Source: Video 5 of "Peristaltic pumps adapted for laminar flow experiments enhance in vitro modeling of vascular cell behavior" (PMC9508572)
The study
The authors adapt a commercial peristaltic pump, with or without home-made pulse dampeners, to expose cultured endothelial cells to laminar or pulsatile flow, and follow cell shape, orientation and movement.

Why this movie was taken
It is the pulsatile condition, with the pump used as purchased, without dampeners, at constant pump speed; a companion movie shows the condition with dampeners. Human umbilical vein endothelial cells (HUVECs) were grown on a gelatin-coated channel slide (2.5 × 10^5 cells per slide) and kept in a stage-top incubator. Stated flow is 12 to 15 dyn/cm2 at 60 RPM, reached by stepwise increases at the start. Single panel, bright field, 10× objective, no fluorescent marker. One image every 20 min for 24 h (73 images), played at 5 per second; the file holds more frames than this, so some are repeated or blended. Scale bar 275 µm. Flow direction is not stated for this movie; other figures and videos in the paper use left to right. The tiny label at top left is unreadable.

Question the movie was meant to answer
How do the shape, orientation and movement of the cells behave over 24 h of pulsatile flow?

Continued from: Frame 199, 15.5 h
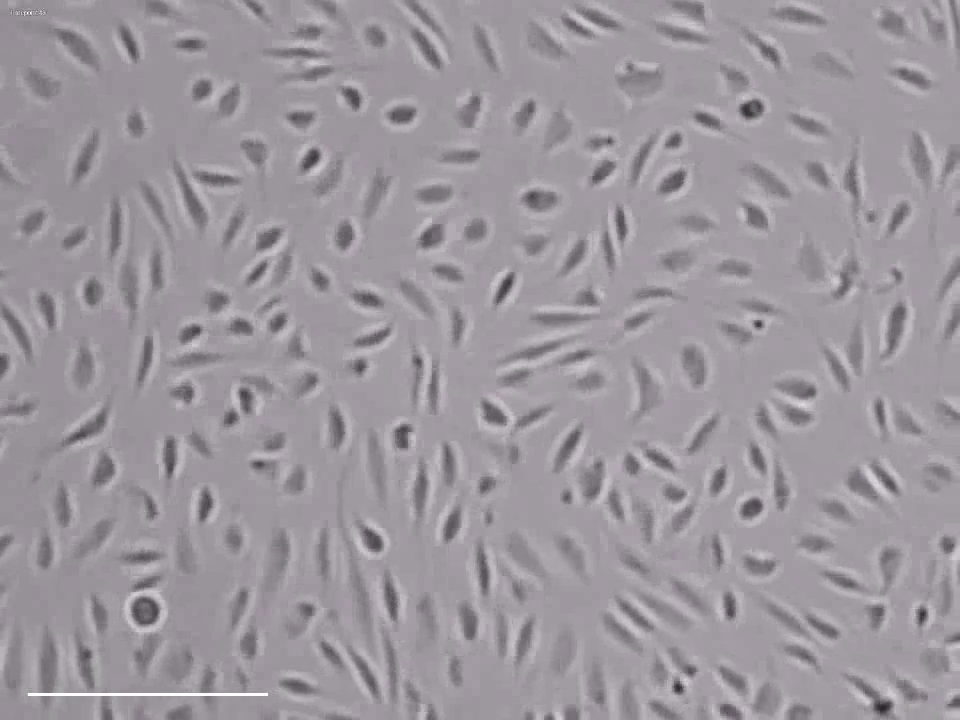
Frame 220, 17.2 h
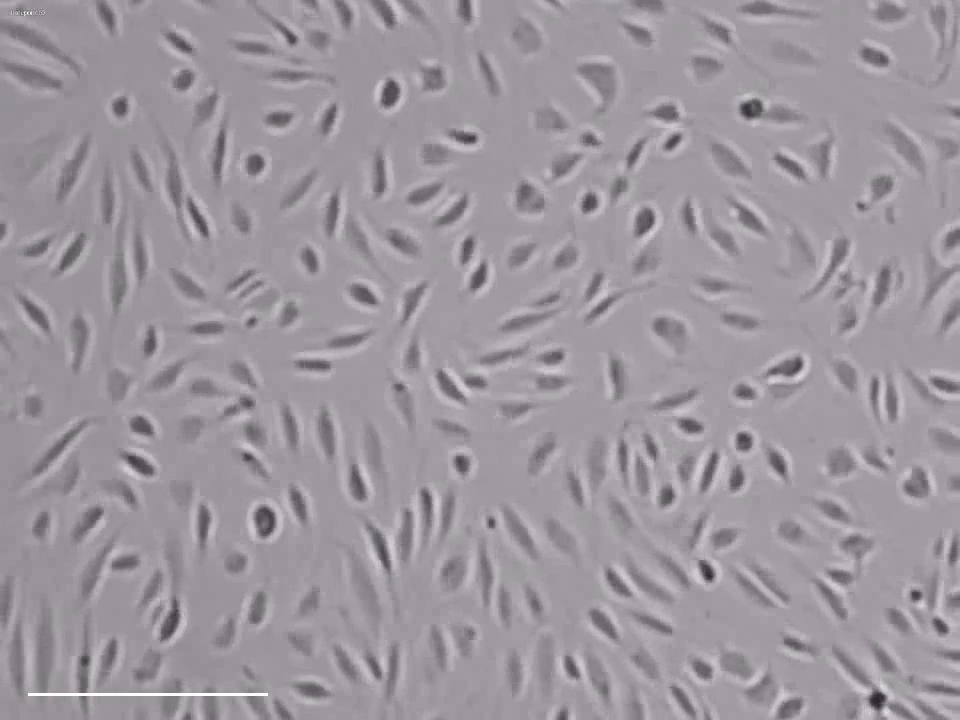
The endothelial cells keep migrating left, about 19 µm on average in 1.7 h with nearly eight in ten going that way, and the weak field-wide bias toward steep axes persists. Right of centre, the tilted stream is loosening as its long spindles shorten, turn more oblique and space out, so the main group lying left to right is weakening. The steep pair above it parted by about 16.6 h, and one partner became compact. Below it, mixed cells narrowed into a steep bundle, while the broad crescent contracted into a steep spindle by 17.2 h. Contact guidance with continuing adhesion turnover fits these local changes.

The lower-left sphere divided. It stayed round until 16.3 h, became two-lobed by 16.6 h, and by 17.2 h a dark and a paler body lay elongated side by side, as expected of daughters respreading after cytokinesis. It had been fully round for about 1.5 h, so pulsatile flow neither detached it nor prevented division. Nearby, a steep oval shortened and rounded by 17.2 h.

At the far right, slender cells lie across the fixed debris; the tangle there does not show a new cell breaking down.

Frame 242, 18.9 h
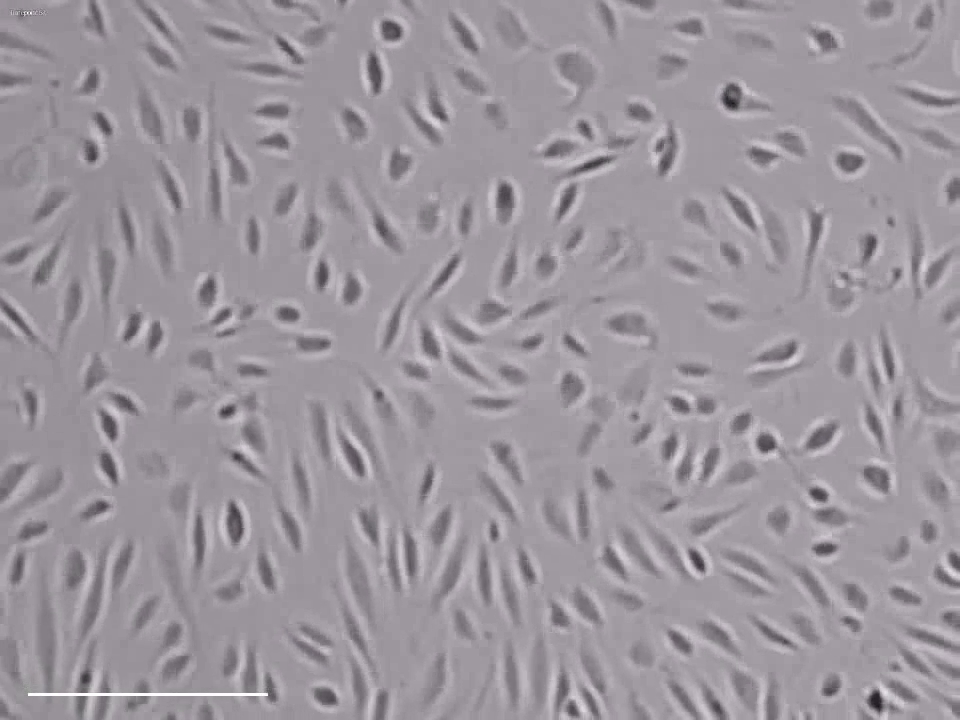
The endothelial cells are still migrating left, now with a slight upward component, and the layer's bias toward steep axes has grown a little. The mean shift was about 19 µm left and 9 µm up, and only about one tracked cell in sixteen went right. Local turning continues within this. Right of centre, the tilted stream came apart by 18.9 h: its left-hand cells tilted the opposite way and now curve away from steeper spindles beside them. Above it, a steep chain had turned into a near-horizontal pair by 18.6 h. The loss of the stream removes the largest near-horizontal group, while the steep cells below the centre persist. Contact guidance probably sets these local axes within a broader weak cue.

In the lower left, the two daughters of the earlier division spread into separate oblique cells, while the bright-rimmed round cell nearby narrowed into a steep spindle by 18.6 h without dividing. Farther right, two compact cells now touching resemble daughters, but they were separate at 18.0 h and moved together. Near the upper left, another touching pair also came from two separate spindles that shortened and met; the round cell above them remains.

At the far right, cells have partly cleared the fixed debris, so its beads show more plainly.

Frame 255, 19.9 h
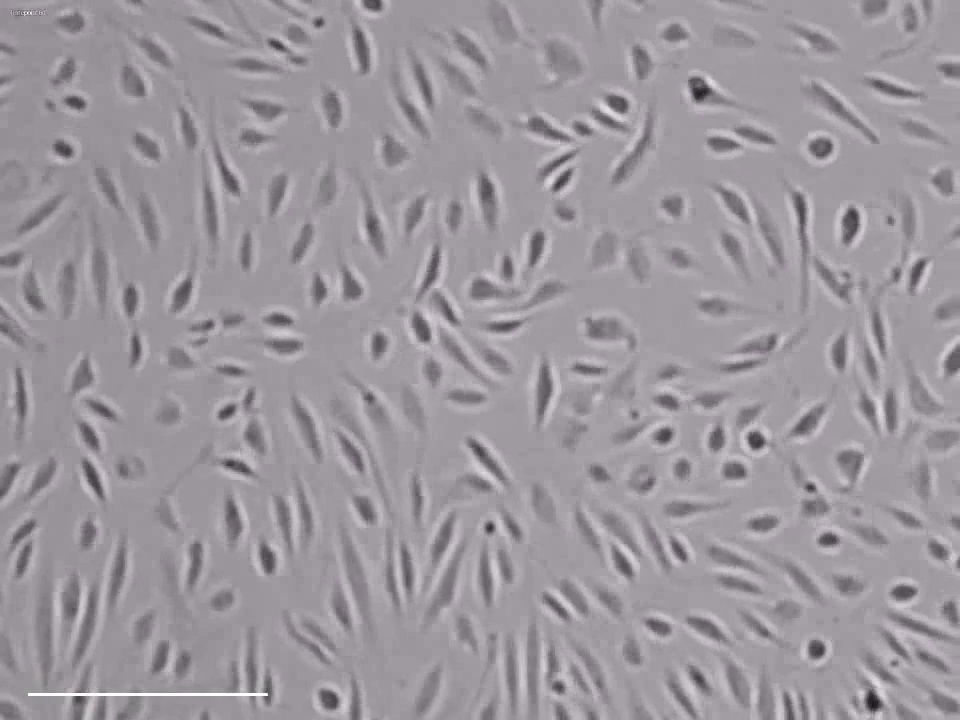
The endothelial cells continue the leftward migration that has built up over many hours, about 12 µm on average in this hour, with 72% moving left by more than 5 µm and 3% right. Fixed debris at the far right kept its place, so stage drift is not the cause. If flow runs left to right this is upstream migration, as reported for endothelial cells under shear (PMC4798962). Their long axes now show a modest field-wide preference for steep to oblique, tilted from upper left to lower right, although neighbouring patches still differ.

Local contacts keep changing. In the upper right, a curved cell and a small dark neighbour that had met it overlapped into one long arc by 19.6 h, and an oval below became a steep spindle, probably through actin remodelling. The two compact cells that had met to the right drifted apart and lengthened, confirming a passing contact. The upper-left touching pair also separated; these had been two independent spindles before meeting, so this too was a passing contact.

Farther down the right side from the dark-bodied host, the rounded cell is now a sphere. At the far right, an oblique spindle has moved onto the fixed debris and covers part of it.

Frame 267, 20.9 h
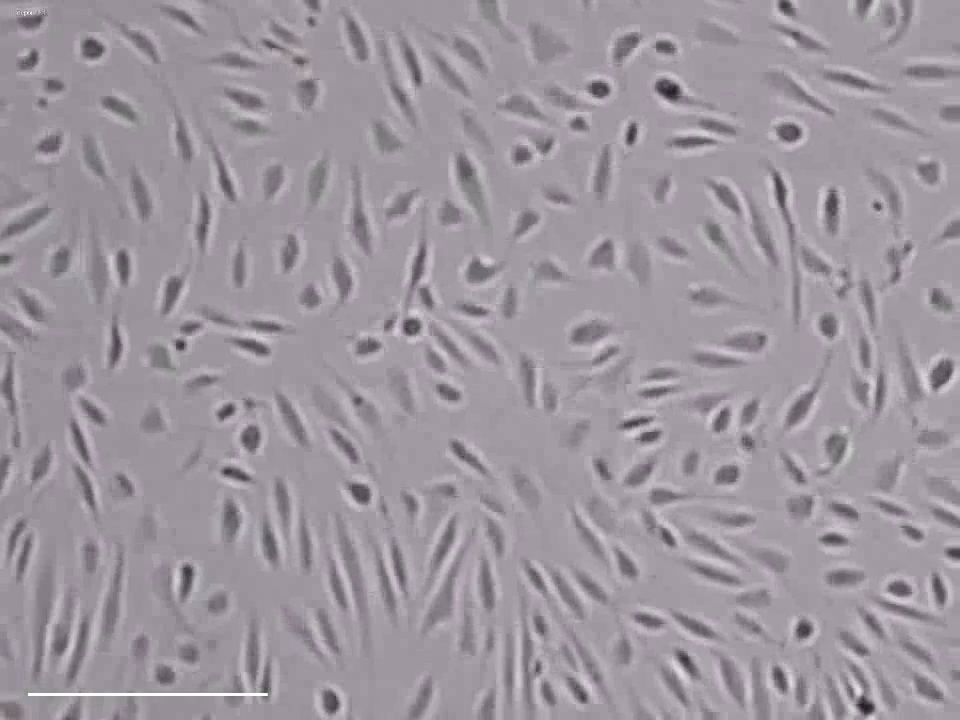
The endothelial cells continue migrating left, about 12 µm on average in this hour and 17 µm in the upper part, with a growing upward component. Upstream migration is possible if flow runs left to right, but collective crowding could contribute. Travel and shape are linked cell by cell: elongated cells that move far tend to travel roughly along their own long axis, as expected of a protruding front and retracting rear. The layer's axes remain modestly biased toward upper left to lower right, so cells leaning that way can advance left and up.

Contacts are still turning over. The long arc in the upper right separated by 20.5 h into a pale spindle and the small dark cell that had joined it, which then moved apart. Right of centre, a long curved cell withdrew its ends into a triangle by about 20.4 h, probably by adhesion release and contraction.

Near the centre, a cell rounded by 20.5 h, fate open. A dark round cell farther right shrank into a ragged body, suggesting death. At the far right, the oblique spindle slid left off the fixed debris, so the beads are exposed again and the cell itself survived.

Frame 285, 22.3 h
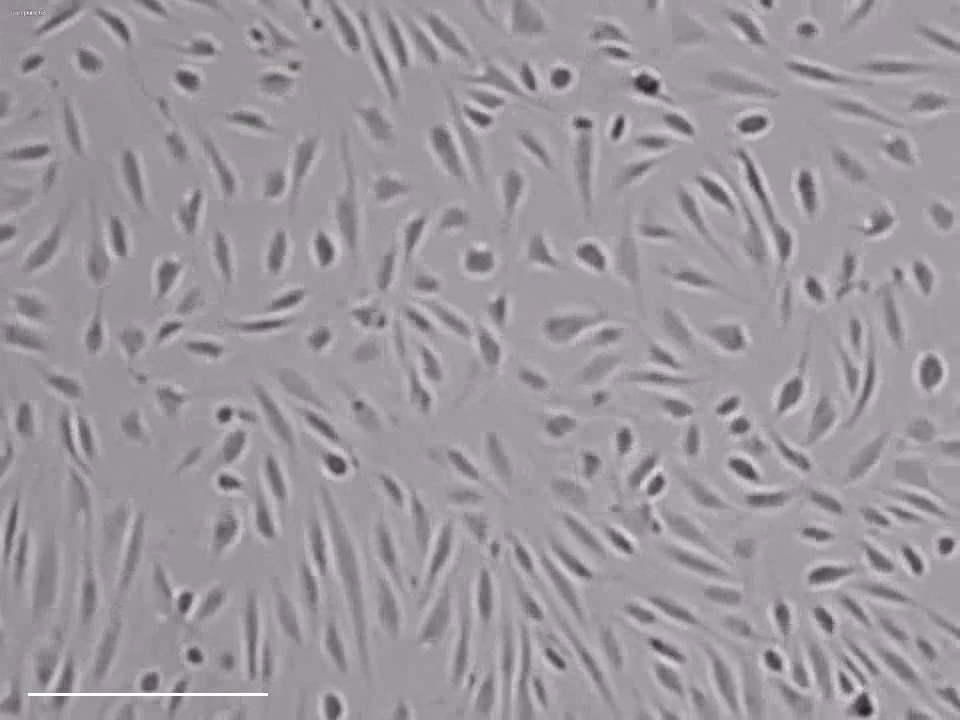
The endothelial cells keep migrating left and increasingly up, about 18 µm and 11 µm on average, and their shared tilt from upper left to lower right is strengthening. In the upper right, several round or compact cells moved about 25 to 40 µm left or up-left, whereas bodies at the bottom edge moved much less. Elongated cells generally travel along their length, so the tilt and the direction of travel now roughly agree. A sustained migration cue is likely, though whether it is upstream remains unconfirmed.

In the lower half, cell axes change gradually from steep at the left, through a fan of oblique spindles, to flatter at the right. Contact guidance would produce such curved local order. Right of centre, a near-horizontal pair split by about 22.0 h as one partner tilted. Above it, the cell that had crossed the far-right debris joined the long spindle's shaft by 21.6 h, and much of the spindle's lower process had disappeared by 22.3 h, probably by tail retraction.

The round cell near the centre lost its spherical form by 22.0 h, leaving a lumpy body nearby; division and death both remain possible. At the far right, a bright-rimmed, probably living cell lies just above the debris.

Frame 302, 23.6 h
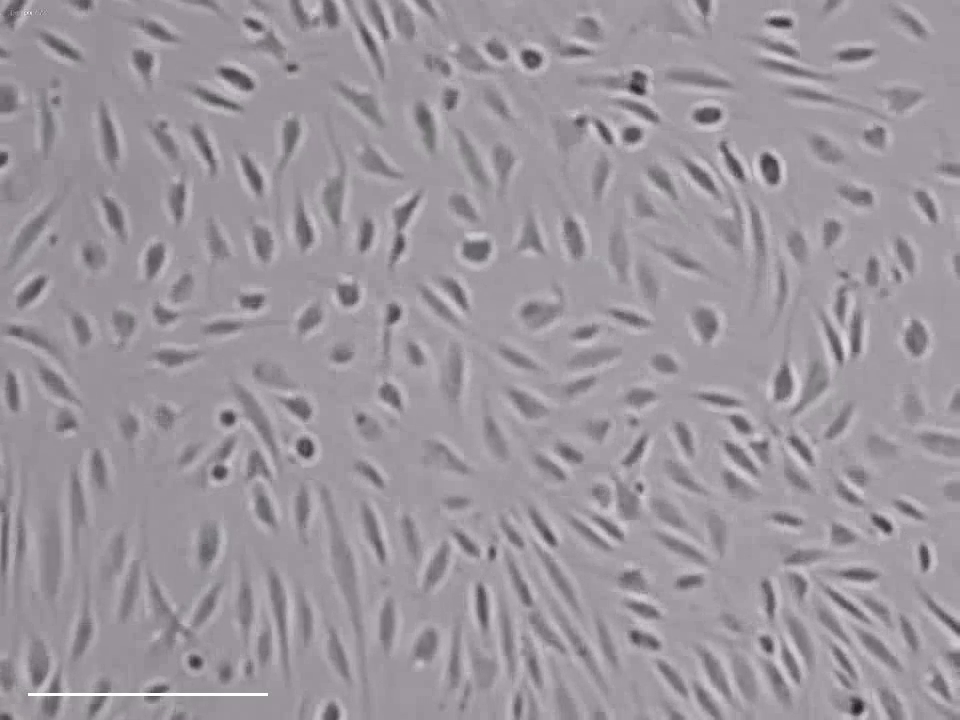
The endothelial cells end almost 24 h of pulsatile flow mobile and with a moderate common tilt: the layer as a whole now leans from upper left to lower right, about 60° from the left-right direction, though with many exceptions. Leftward and upward travel continues, about 18 and 12 µm on average, with several cells at the upper right moving 40 to 50 µm and bodies along the bottom much less. If flow runs left to right, the cells lean well across it while advancing against it. That differs from the usual alignment along flow, and flow, crowding or both could produce it.

Right of centre, the joined spindle resolved by 23.6 h into a shorter upper cell and a long, slender lower one, so contact and sliding probably preceded separation. To its right, a crescent shortened and straightened by 22.9 h into a tight steep bundle, while a compact pair below separated as one partner drew out nearly horizontally. Neighbouring cells can thus still choose different axes, so local guidance persists within the shared tilt.

Above the fixed far-right debris, the bright-rimmed body flattened into an oval by 23.4 h, so it was probably a living cell.

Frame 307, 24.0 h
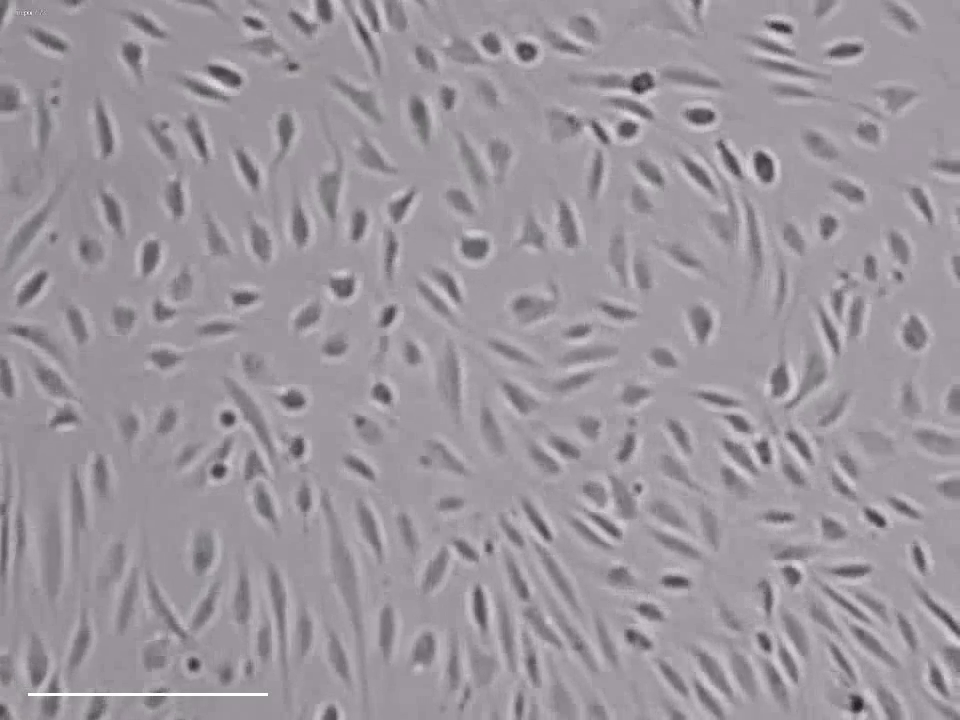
In this last step, probably one 20-min interval, the endothelial cells keep adjusting contacts and tails while holding the moderate shared tilt from upper left to lower right. Left of centre, a cell's long tail toward the neighbour below shrank to a faint remnant as its body became oval. Farther left, another cell lost its thin sideways process. Both fit rear adhesion release with actomyosin contraction. Between them and the upper cells, an end-to-end pair separated, its lower partner lengthening into a steep spindle.

Shape remains reversible: a bright-rimmed sphere in the lower left became smaller and irregular, while a wedge-shaped cell just above rounded up. Respreading, division or death are all possible for the first.

Many upper and middle cells shifted about 5 to 10 µm leftward while several bodies lower down stayed put, so the long-standing migration bias persists. Over 24 h, this pulsatile condition thus shows lasting motility, increasingly directed to the left, moderate elongation and a late, moderate axis lying well off the left-right line. It does not show alignment along that line; pulsatility's role requires the dampened comparison.

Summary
Endothelial cells read drag at their surface and junctions and, as known from other work, convert it into changes in actin, adhesion and polarity. Here pulsatile flow acts on a layer whose cells also steer by contact with neighbours.

At 0.0 h most cells showed short oval bodies with scattered axes, and movement over the first hours was nearly undirected. By 3.1 h many had narrowed, turned and changed neighbours. From about 5 to 8 h a leftward bias emerged; it reached roughly 11 to 13 µm/h from about 12 h and lasted to the end, with an upward component late on. Debris at the far right kept its place for 24 h, so this is migration. Parallel groups formed and dissolved meanwhile: a near-horizontal patch appeared by 8.5 h and lost coherence by 10.1 h, and a tilted stream came apart by 18.9 h. From about 15 h a weak field-wide axis appeared and strengthened. At 24.0 h cells leaned from upper left to lower right, about 60° from the left-right direction. Three divisions were followed from sphere through two lobes to two respreading cells, near 1.7 to 2.0 h, 7.5 h and 16.6 h. Other cells rounded and respread without dividing, and a few bodies probably died.

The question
Shape: the median length-to-width ratio of cell bodies rose from about 1.95 to 2.9, but compact cells remained and elongation was reversible. Orientation: an order score (0 random, 1 perfect) stayed near zero to about 14 h apart from a faint rise around 11 h, then reached 0.48, around a steep-oblique axis rather than left to right. Movement: individual paths were mixed at first; by the last hours more than eight in ten tracked cells moved left and very few right.

The dampened companion movie differs sharply. Its cells reached a ratio of about 3.9 and an order score of 0.86 along the left-right direction, yet also moved left, about 15 µm/h. Suspended particles in the study's undampened recording at reduced pump speed travel left to right with brief backward surges. Flow in this movie is therefore probably left to right, and the migration probably upstream, although its direction is not stated. Pulsatility may permit upstream migration, with a slower onset, while disturbing alignment. But the companion field holds more cells, there is no static control, and this is one field per condition, so the cause is not isolated.

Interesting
1. Probable upstream migration developed before a common axis, and the two conditions share it while differing in alignment. Single cells are not uncoupled: elongated cells moved within about 20 to 30° of their own long axis. Front-rear polarity may therefore respond to mean flow while alignment needs steadier flow. In other work HUVECs under high shear polarise against flow, and physiological VEGF-A turns their axis across it (PMC7960671). Sure of the movement, unsure of the cause. Test: reverse the flow, track nuclei and Golgi position, and vary VEGF-A with and without dampeners.

2. Order varies by region: steep at lower left, more oblique toward lower right at 24.0 h. Crowding and contact guidance could produce this, as could uneven shear or backflow. Fairly sure of the pattern, unsure of the explanation. Test: match density, map shear with beads, and perturb VE-cadherin.

3. Rounding had two outcomes. Some spheres divided, while others respread, for example the lower-left cell that was round at 17.2 h and a spindle by 18.6 h. Pulses may loosen adhesions temporarily, or cells may contract spontaneously. Quite sure of both outcomes, unsure of flow's role. Test: image every minute with histone, paxillin and caspase reporters, comparing static, dampened and pulsatile conditions.

